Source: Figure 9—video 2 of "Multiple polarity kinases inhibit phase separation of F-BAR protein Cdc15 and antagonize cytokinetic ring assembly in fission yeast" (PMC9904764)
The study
Cdc15 helps attach the cytokinetic ring to the plasma membrane in Schizosaccharomyces pombe. It is phosphorylated at many sites in a long disordered region. The authors ask how the polarity kinases Pom1, Kin1, Shk1 and Pck1 affect its behaviour, using kinase inhibition, mutants, simulations, purified protein and live imaging.

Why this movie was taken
It follows Cdc15 spots at close range in living cells of the mNG-cdc15-31A strain, in which 31 sites targeted by these kinases are changed to alanine so they cannot be phosphorylated. The mutant is made from the endogenous locus and tagged with mNeonGreen, so the signal reports Cdc15 itself. The text discusses such spots at the cortex of interphase cells. Single small cropped panel, greyscale, with Cdc15 signal dark on a light background; no cell outline is marked. The file has 17 frames but only about 4 distinct images. Frame interval is not stated for this movie, and no clock or scale bar is visible in the frames supplied.

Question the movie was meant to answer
How do spots of Cdc15-31A behave over time in living cells, in position, number, size, shape and brightness?

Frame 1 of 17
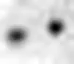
Cdc15 in this cell has gathered into two separate clusters, with only a faint, uneven signal between them. That faint signal is probably a mix of dilute or out-of-focus Cdc15 and background. From other work, Cdc15 is a dimer whose curved F-BAR domain binds membrane and assembles into oligomers, while its SH3 domain recruits other ring proteins. The long disordered region between them acts as the switch: heavily phosphorylated in interphase by polarity kinases including Pom1, Kin1, Pck1 and Shk1, it weakens membrane binding and self-association, and dephosphorylation at mitosis lets Cdc15 scaffold the cytokinetic ring on the plasma membrane (PMC10517346). In the 31A mutant the polarity kinases cannot add phosphate at their target sites, so that brake should be partly released.

One cluster is denser, compact and nearly round. Its neighbour is dimmer at its peak but broader, about a third longer in the direction of the first, so the two give similar total signal (the dim one about nine tenths of the dense one) and probably hold comparable amounts of Cdc15. The dimmer one may be more loosely packed, a little out of focus, or smeared by moving during the exposure. Blur at this scale would round off any small assembly, so shape alone cannot separate a liquid-like condensate from a membrane-bound oligomer or an endocytic patch. Behaviour over time is the better test: fixed scaffolds should stay put, endocytic patches should appear and vanish, and fluid assemblies could move, exchange material or merge and relax.

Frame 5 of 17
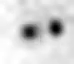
The dimmer Cdc15-31A cluster has moved toward its neighbour, cutting the distance between their centres by about a third and the clear space between their edges by more than half, while the denser cluster has stayed almost in place. Movement of one alone rules out simple drift of the whole cell. If this is the same cluster, it is not rigidly fixed at one site. It may have slid along the inner face of the plasma membrane, since F-BAR domains bind lipids and can diffuse laterally with them, but no membrane is marked here. With so few time points, loss of one cluster and assembly of another nearby cannot be excluded.

The moving cluster is also brighter at its centre and slightly narrower along its path, and its total signal is up by roughly a sixth, so it either gained Cdc15 or came into better focus; tighter packing alone would not raise the total. The stationary cluster looks slightly elongated, but across the axis between them, so it is not reaching toward its neighbour. Paler signal still separates the two. The slight haze there is about what overlapping blur would give, so this is approach, not fusion.

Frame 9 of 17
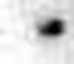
The two Cdc15-31A clusters have met and now form one continuous body, with no pale gap left between them. The mobile cluster's previous site is empty. The joined body keeps its dense core where the stationary cluster was, now more than twice as large, and extends a dimmer lobe toward the side the other came from, as expected if the mobile cluster kept travelling and is now joining its neighbour. Its total signal and its area are close to the sum of the two separate clusters. So the mobile cluster has not simply disassembled beside an unchanged neighbour: its Cdc15 appears to be in the joined body. One cluster could still have dissolved while the other took up an equal amount, but that is a less simple reading.

The uneven, elongated shape suggests an early stage of fusion, before the contents have mixed and rounded up. Without phosphate on its disordered region, Cdc15 probably makes many weak contacts with other Cdc15 molecules, so touching clusters could stick and exchange material. Contact alone does not show fluidity: two solid patches lying closer than the microscope can resolve would look similar. Relaxation into a single round spot that keeps the combined signal would favour a liquid-like condensate; a persistent two-lobed shape would argue against it.

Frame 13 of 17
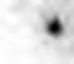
The joined Cdc15-31A body has drawn in to a single compact, nearly round spot where the stationary cluster sat. The dimmer lobe is gone and no second cluster has reappeared, so within this interval the two did not visibly separate or keep a two-lobed shape. This is the shape expected after fusion and relaxation, if unphosphorylated Cdc15 molecules hold together through weak, exchangeable contacts and surface tension rounds up the assembly. The spot still tapers slightly on one side, so it may not have fully relaxed, though a taper this small could be noise.

The amount does not fit a simple merger. The spot covers about a third less area than the joined body and gives only about 60% of its signal; it is only about a fifth to a quarter brighter in total than the stationary cluster was before contact. The unsaturated rim has not strengthened to match a doubled content, so hidden brightness in the clipped core is unlikely to make up the difference. Most of the signal added at contact is therefore missing. Cdc15 may have returned to the dilute pool, or part of the body may have left the focal plane. Uniform bleaching is unlikely, because the faint signal around the spot rose slightly. Fusion followed by partial loss fits, but so does brief contact after which the mobile cluster dissolved or moved out of view.

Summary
Cdc15 dimers bind the plasma membrane through F-BAR domains and, from other work, phase separate and oligomerize when dephosphorylated at mitosis (PMC10517346). In Cdc15-31A the polarity kinases cannot phosphorylate their target sites, so self-association and membrane binding should be favoured. The frame interval is unknown, so only order can be given. At frame 1 Cdc15-31A formed two separate clusters, one dense and one dimmer but broader, with similar total signal. By frame 5 the dimmer one's centre lay about a third of the way closer and it was brighter, while its neighbour stayed in place. By frame 9 they formed one continuous, elongated body whose signal matched the sum of the two. By frame 13 a single compact, nearly round spot remained at the stationary site, with only about 60% of the joined body's signal. The likeliest sequence is approach, contact, apparent fusion and rounding up, with loss of material from the spot or from view in the last step.

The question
The movie answers partly. Two Cdc15-31A spots became one: separate at frames 1 and 5, joined at frame 9, single at frame 13. One spot moved and the other stayed nearly fixed. The mobile spot became brighter as it approached; the joined body was larger and irregular, then smaller and rounder. The matching signal at contact and the later rounding support liquid-like fusion. They do not prove it, because there are only four distinct images, resolution is limited, and the final spot holds only about a fifth to a quarter more signal than the stationary one had before contact, where a complete merger should roughly double it. In the companion movie of the same strain (Figure 9—video 1) one elongated body becomes two-lobed and then two rounded spots that move apart, so these assemblies can apparently part as well as join. With one event of each kind and no wild-type or phosphomimetic comparison, neither typical behaviour nor the effect of the mutations can be judged.

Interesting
1. Only one cluster travelled (frames 1–9), although the two gave similar total signal, so a difference in amount of Cdc15 does not obviously explain it. The stationary cluster may be anchored to a binding partner or membrane site. Confidence is high for the asymmetry in this event and low for its cause. Track many pairs, with a membrane or partner marker, and relate mobility to summed intensity.

2. The signal added up at contact but about 40% was missing after rounding (frames 5, 9, 13). Cdc15 may have returned to the dilute pool, spread in depth, or the mobile cluster may have left again. Confidence is moderate for the loss, since display scaling is unknown and a few core pixels are clipped, and low for its cause. Measure summed intensity in unsaturated, fast z-stacks, and bleach one cluster before contact to follow mixing.

3. The background around the mobile cluster's first site paled mostly as that cluster left (frames 1–9), while the faint signal around the remaining spot rose slightly when the joined body shrank (frames 9–13). The paling may be only loss of the cluster's own blur; the rise could be Cdc15 released from the joined body, or a focus change. Confidence is low. Quantify raw intensity with a membrane marker and a fixed scale.

